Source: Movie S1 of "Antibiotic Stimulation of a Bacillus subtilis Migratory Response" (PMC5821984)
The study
The authors grow the soil bacterium Bacillus subtilis (undomesticated strain NCIB 3610) close to different Streptomyces species on rich agar, and look at how each organism's pattern of growth depends on the other and on the distance between them.

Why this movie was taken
It is a time-lapse of the basic coculture assay with one pair, B. subtilis and Streptomyces venezuelae. It shows one whole agar plate from above in ordinary colour photography, with no fluorescent marker or dye. S. venezuelae spots form the horizontal row and B. subtilis spots the vertical row, making a cross, so that spots of each species lie at different distances from the other. In the general protocol, Streptomyces spores are spotted first and grown for 12 h at 30°C, then B. subtilis is spotted, starting 6 mm away, on GYM7 medium (normally 1.5% agar). The recording covers 72 h; no clock is printed and the frame interval is not given. The plate is 8.4 cm across.

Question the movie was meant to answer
How do the spots of each species change in size, shape, texture and position over time, and does this depend on how near they are to the other species?

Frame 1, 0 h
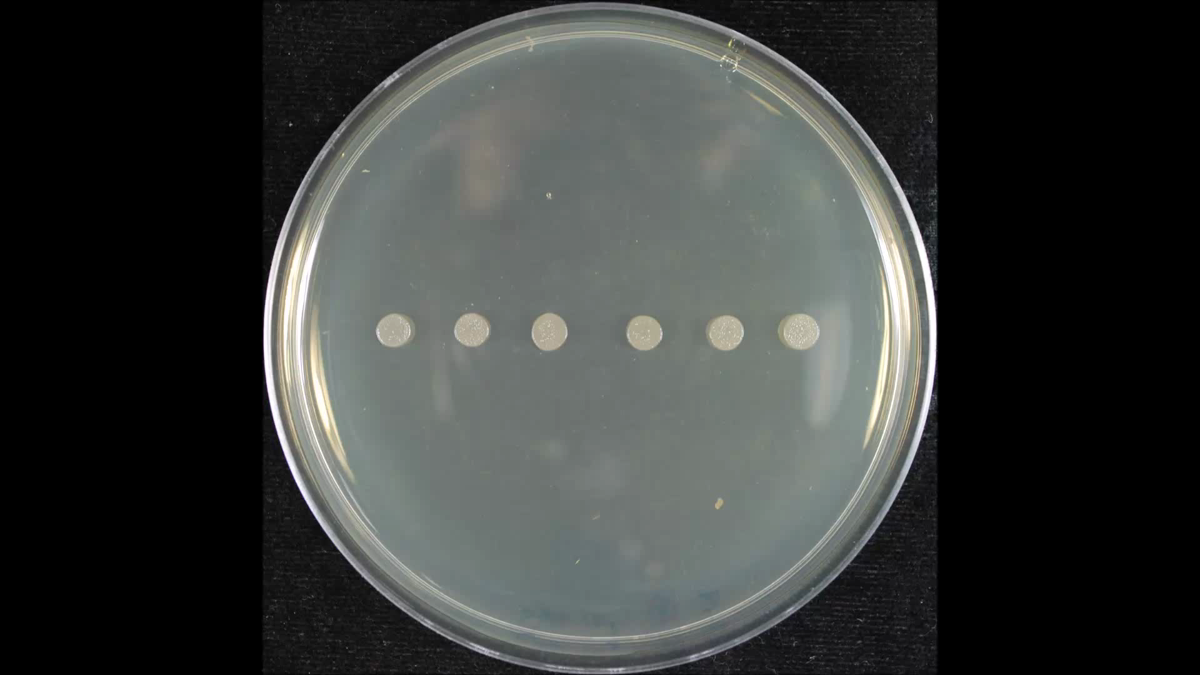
Two soil bacteria with opposite ways of occupying a surface are about to share one sheet of nutrient agar. Streptomyces venezuelae grows as branching hyphae: spores germinate, a vegetative mycelium anchors in the agar, and aerial hyphae later rise and divide into spores. It extends by hyphal tips, so its colonies normally stay where they were placed. Bacillus subtilis NCIB 3610 grows as single rods that can build a wrinkled, matrix-bound biofilm, or spread by flagellar swarming or by sliding on secreted surfactin. Both are known to release antibiotics and other diffusible metabolites and to compete for nutrients, so the cross layout tests whether a colony's form and spread depend on how near the other species is.

At this moment only S. venezuelae is established. Its six spots are already opaque, sharply bounded discs about 4–5 mm wide, consistent with germination and dense mycelial growth during the 12 h head start. All six look alike, so there is no position effect yet. The fine speckling on them could be uneven mycelium or light glinting off it; it does not show that sporulation has begun. The vertical arm carries no trace of B. subtilis, not even the outline of a drop, so its cells have probably not been spotted yet, which fits a protocol that adds them after the Streptomyces head start.

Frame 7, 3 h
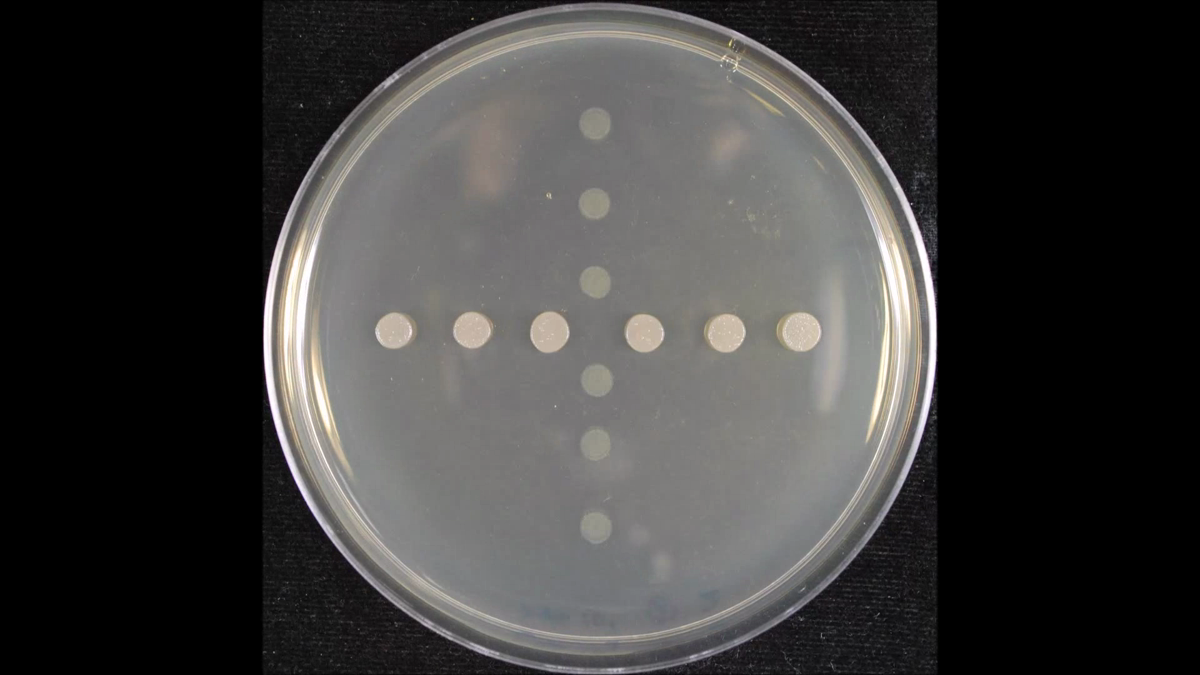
Bacillus subtilis has now entered the coculture and begun multiplying. All six faint films appear together in a single step by about 1.4 h, along with changes in lighting and loose particles, which suggests that the plate was opened for spotting just before.

The films are nearly transparent at first, then turn clearly more opaque by 3 h while keeping their 4 mm footprint. This fits rods recovering from transfer and then dividing, so that denser cells scatter more light. They are filling the inoculated area; neither swarming nor sliding is visible, and there are no biofilm wrinkles. Near and far spots thicken alike, so any S. venezuelae metabolites have not visibly altered early growth.

The S. venezuelae discs are slightly wider, mostly across the same break, consistent with continued hyphal extension. Their paler tone cannot be read as aerial growth because the lighting changed.

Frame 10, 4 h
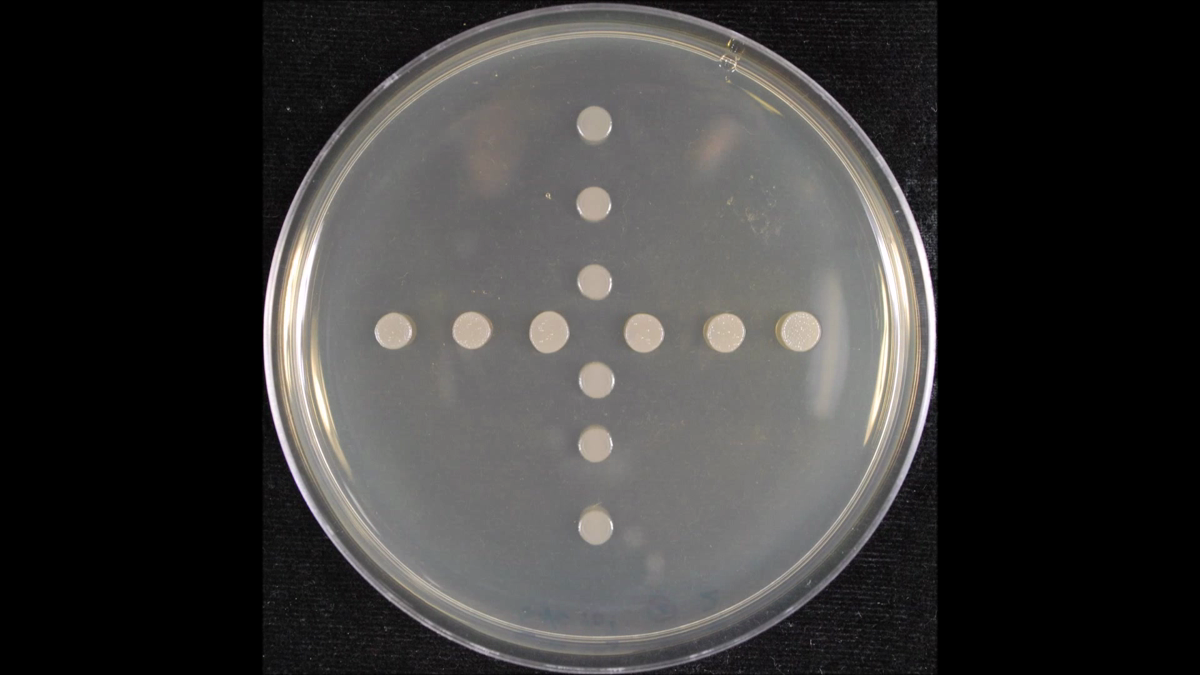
Bacillus subtilis has gone from thin films to thick, raised colonies, so each spot now holds many layers of cells. Between 3 and 4 h all six turn from translucent to opaque together, with glossy, rounded rims and a slightly wider footprint, from about 3.9 to 4.5 mm. Division probably drove this, with cells piling upward and pushing outward a little as they drew on the rich agar. Successive pictures are about 1.4 h apart, enough for several divisions at rich-medium rates, so the change need not mean that recording paused; B. subtilis grown alone on a companion plate also turns opaque from one picture to the next.

The glossy rims suggest a moist surface, perhaps with early matrix or surfactin, but no wrinkles, swarming or sliding are visible. Near and far colonies match, so S. venezuelae has not detectably restrained or stimulated B. subtilis growth. Its own discs hardly change, consistent with slow hyphal extension from a fixed mycelium.

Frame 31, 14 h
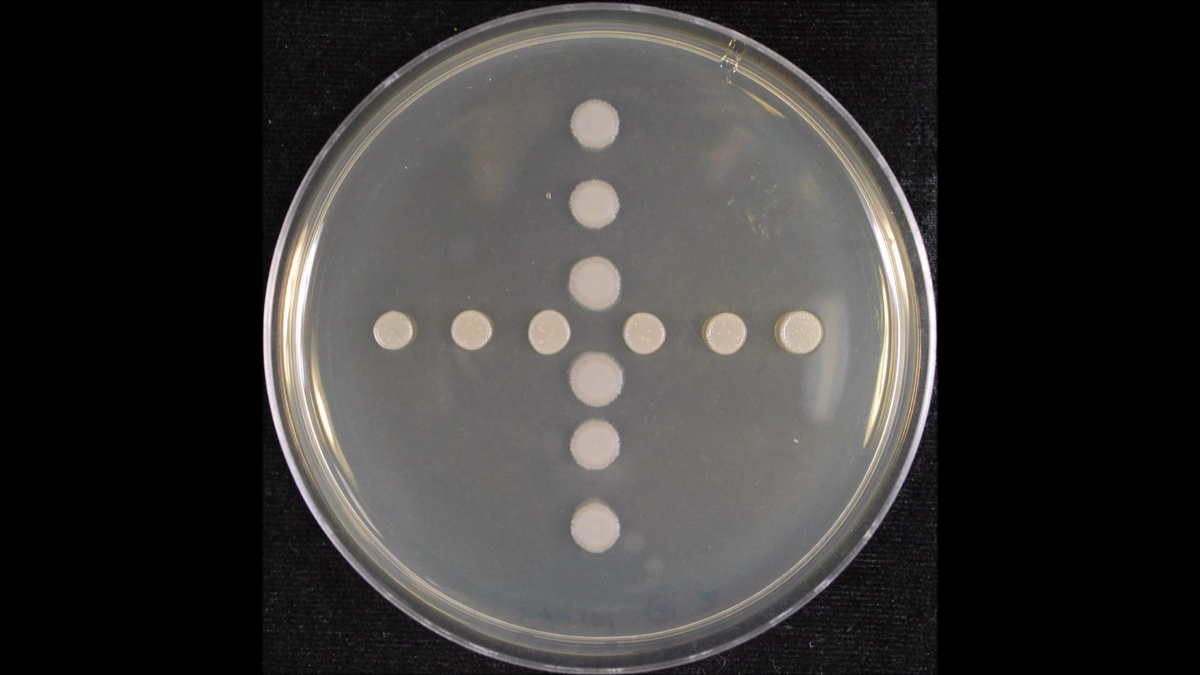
Bacillus subtilis has shifted from mainly thickening to spreading outward, and distance from S. venezuelae may now be starting to matter. All six colonies widen smoothly from 4.4 mm with rounded rims until about 10 h. Their margins then fray into a thin, uneven fringe, first and most clearly in the two colonies nearest the cross centre. Those two reach about 6.5–7 mm, against roughly 6 mm for the far ones. Competition for nutrients or inhibition by S. venezuelae would predict the opposite, so a diffusible cue or altered agar from the mycelium may be favouring spread, although plate position alone could contribute.

An edge advance of only about 0.1 mm per hour fits growth pushing cells outward, perhaps as early sliding; known swarming is far faster. The glossy rims turn matte by 14 h, possibly as matrix accumulates, but no wrinkles show. S. venezuelae barely widens and stays in place, with no clear response to its neighbours.

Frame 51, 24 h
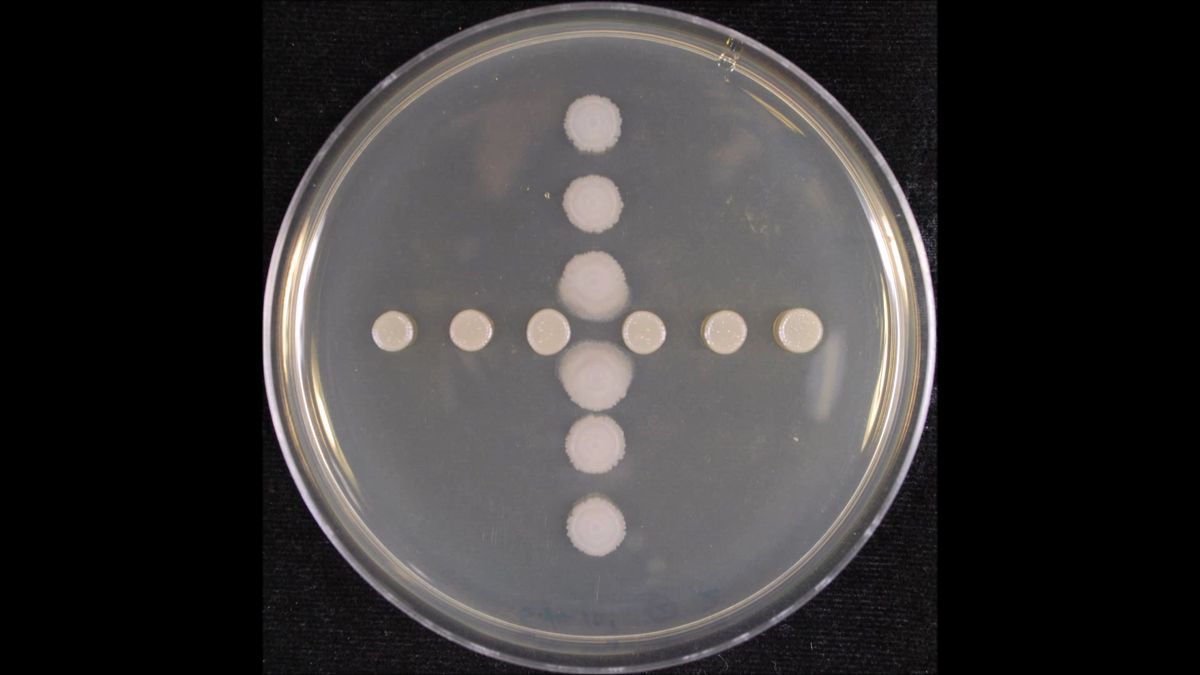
Bacillus subtilis is now spreading directionally, with the strongest advance toward S. venezuelae. The two colonies nearest the cross centre grow to about 9–9.5 mm across, against about 7.2 mm for the farther ones, and the skew builds steadily from roughly 18 h. Their facing edges advance about 1.4 mm as thin, smooth, diffuse aprons, while their opposite edges gain only about 0.5 mm and stay notched like the far colonies.

This lopsidedness within single colonies weakens the plate-position explanation. A cue from B. subtilis itself also fits poorly, because the nearest sister colonies lie on the slow side. More likely, a diffusible S. venezuelae product or change in the agar acts locally, since no contact is visible. The cells may be starting to slide, with division pushing a thin layer over a surfactin-wetted surface; the pace, about 0.14 mm per hour, is far below typical swarming, though motility cannot be seen here.

S. venezuelae holds its size and position, showing no visible inhibition of itself or of its neighbour.

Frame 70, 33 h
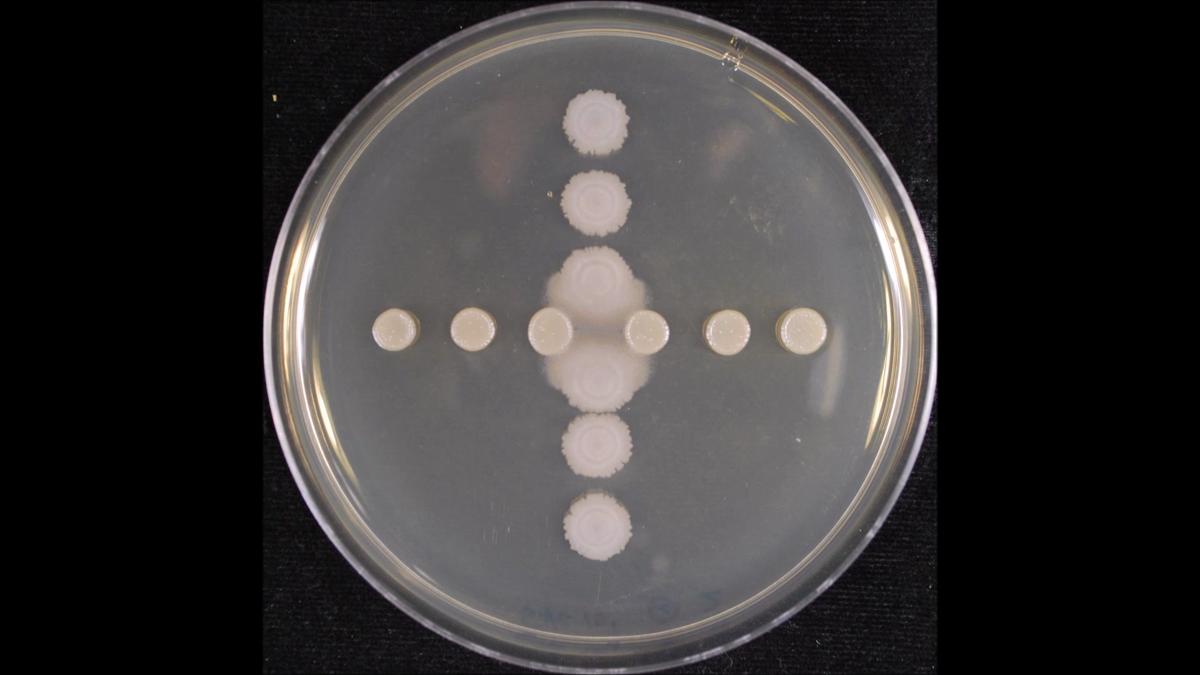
Bacillus subtilis has carried its directed spread all the way to S. venezuelae, apparently without being stopped by it. The aprons of the two central colonies reach the innermost S. venezuelae discs at about 26–27 h, one colony slightly before the other, leaving no clear inhibition zone. The opposing B. subtilis fronts close from about 2.4 mm apart to a narrow strip by 29 h and have nearly merged by 33 h. The joined growth stays thinner than the colonies behind it, perhaps because both sides have depleted the nutrients between them.

The central colonies also broaden to about 13 mm, with their thin flanks bulging most beside the S. venezuelae row while their far sides gain only about 0.7 mm. Colonies farther out reach just 8–9 mm and keep lobed margins. This strengthens the case for a local, diffusible S. venezuelae cue or altered agar. Smooth flanks advancing about 0.2 mm per hour still fit sliding, though cell movement is unresolved.

S. venezuelae keeps its position and widens only slightly despite contact, showing no visible overgrowth or lysis.

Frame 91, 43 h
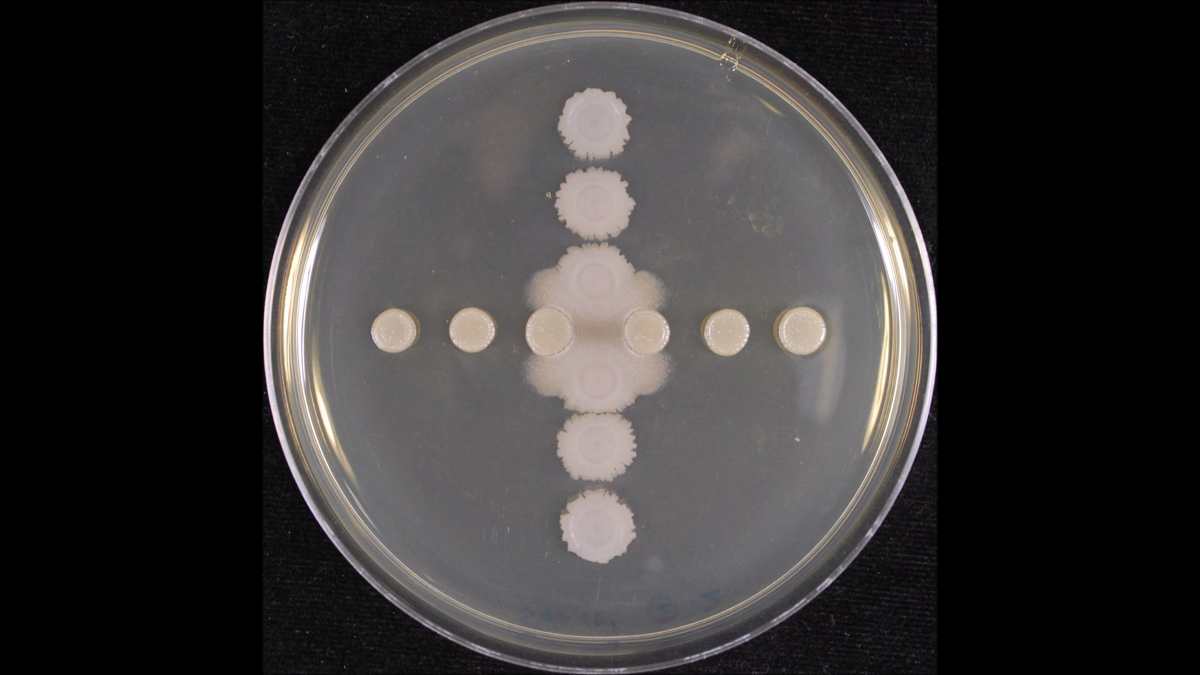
Bacillus subtilis is now skirting the innermost S. venezuelae colonies instead of stopping on contact. Thin lobes from both central colonies run along either side of the row and just pass the outer edges of those discs, taking each colony's span from about 13 to 18.5 mm. They advance fairly steadily at about 0.25 mm per hour per side, while the far sides barely move. Colonies farther out also face unused agar, yet widen by only about 0.5 mm per side, so fresh nutrients alone do not explain the spread.

The cells probably follow a halo of S. venezuelae-modified agar, still by a sliding-like mechanism; the grainy fronts suggest sparse cell groups. Growth between the central discs adds a faint film, leaving the central band thinner, perhaps where nutrients are depleted.

S. venezuelae discs stay in place and are not visibly overrun. A beaded margin is clearer around the inner pair, possibly from B. subtilis piling against the mycelium, though glints could contribute.

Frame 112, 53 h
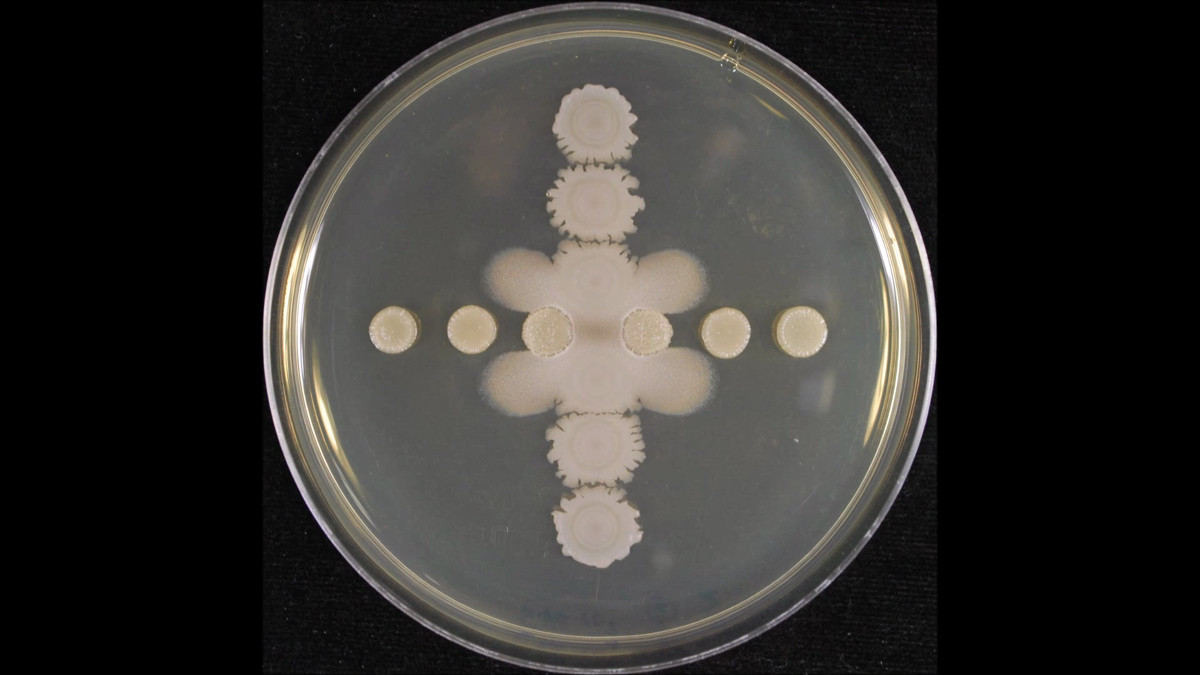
Bacillus subtilis is now spreading far along both sides of the S. venezuelae row. The central colonies' lobes creep outward at about 0.2 mm per hour per side until 49 h, then leap about 3 mm in one step as every B. subtilis colony widens and the lighting shifts. B. subtilis grown alone on a companion plate leaps at the same point, so a recording gap, not a burst of motility, is the likely reason. By 53 h the pairs of lobes span about 28–30 mm, their tips level with the second S. venezuelae discs.

The smooth, grainy-fronted lobes still fit sliding, probably on agar conditioned by S. venezuelae. They stay out of the agar just beyond the inner discs, so an inhibitor or nutrient depletion there may steer them alongside the row. Farther colonies reach only about 10.5–12.5 mm, their radial clefts deepening. Narrow gaps persist even between these same-strain colonies, consistent with local depletion.

Across the same gap the inner S. venezuelae discs turn coarse and mottled and begin to bulge on their Bacillus-free side, while outer ones stay smoother, so lighting alone is unlikely. Contact may have altered their development, damaged hyphae or let B. subtilis invade; these views cannot distinguish these.

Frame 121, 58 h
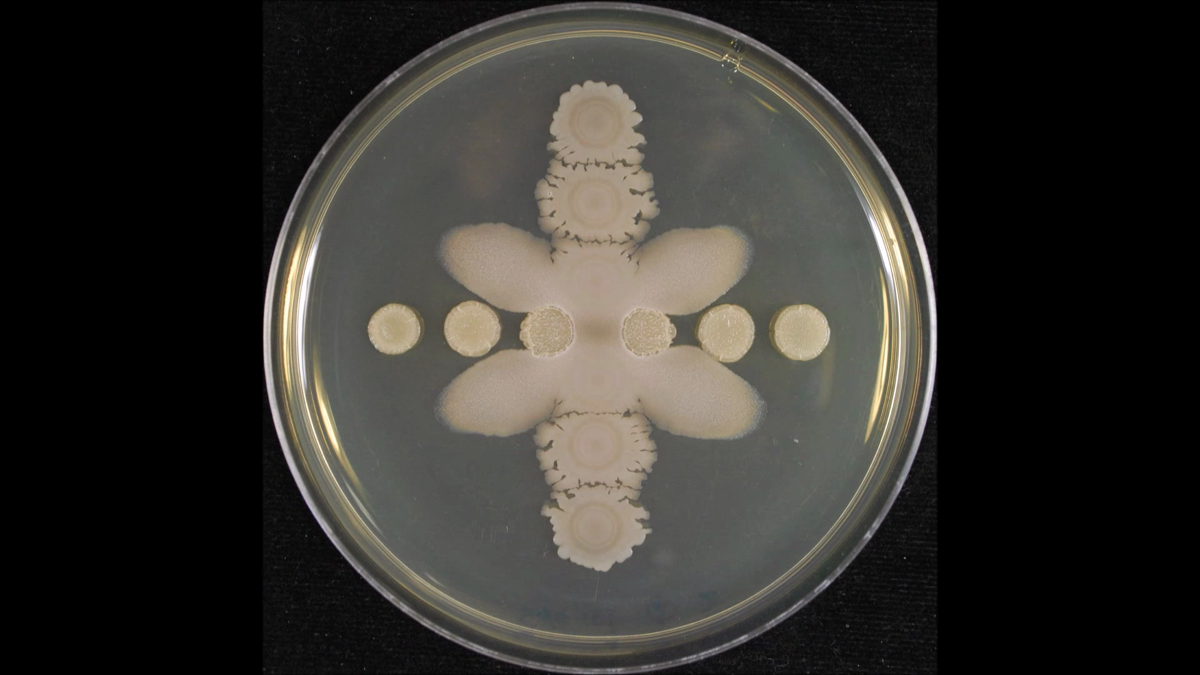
Bacillus subtilis keeps extending its four lobes, but they now veer away from the S. venezuelae row instead of running beside it. The tips creep at about 0.25 mm per hour per side until 56 h, then gain about 5 mm in one step as colonies of both species enlarge. A lone colony on a companion plate jumps at the same point, so this is probably another recording gap. The lobes now span 39–41 mm, past the second S. venezuelae discs.

Their inner edges, now sharp, leave clear agar in a wedge beyond the point where each lobe passes the second disc, but one lobe already meets its second disc and another nearly does. Any inhibition right at those discs is therefore weak, and local inhibition or depletion acts more plainly along the rest of the row; attraction toward the mycelium cannot alone explain the path. Sliding still fits, though motility is unresolved. Second-rank B. subtilis colonies reach about 15 mm and the outermost about 12–13.5 mm, which could reflect a cue weakening with distance, but the lone colony reaches about 18 mm with no S. venezuelae, so their width alone does not show a response.

S. venezuelae still grows: second discs widen from about 6.3 to 7.2 mm and become speckled, and inner ones stay mottled, with knobbly outgrowths toward agar free of B. subtilis.

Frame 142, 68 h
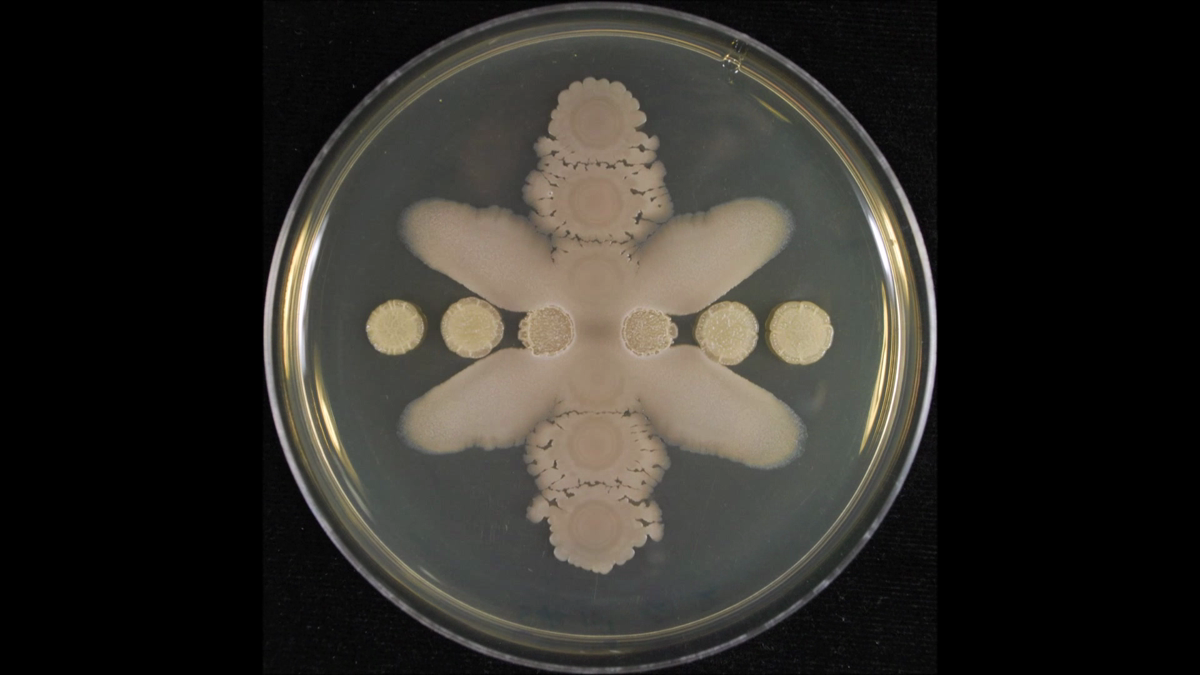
Bacillus subtilis keeps channelling its spread into the four lobes, whose tips climb farther from the S. venezuelae row and are now level with its outermost discs. The lobes span about 49–51 mm. Tips creep at roughly 0.2 mm per hour per side until 62 h, gain about 2.3 mm in one step by 63 h as every colony widens, then continue at about 0.4 mm per hour. The step falls where a lone colony on a companion plate also jumps, so another recording gap is likely.

The tips remain thin and smooth while the lobes' inner edges hardly move, still consistent with sliding along a corridor between favourable agar and agar that is inhibitory or depleted. One lobe stays pressed against its second disc, so any inhibition there is probably weak. Behind the tips, outer flanks become ruffled. The outermost B. subtilis colonies flare on their centre-facing side but advance only about 0.4 mm at their far ends; a distance-dependent cue could explain this, although agar conditions near the plate edge may also matter.

S. venezuelae's inner discs barely enlarge, whereas the others widen by about 0.5–1 mm and develop notched margins. Nutrient depletion or antagonism by the surrounding B. subtilis could explain the inner discs' stalled growth.

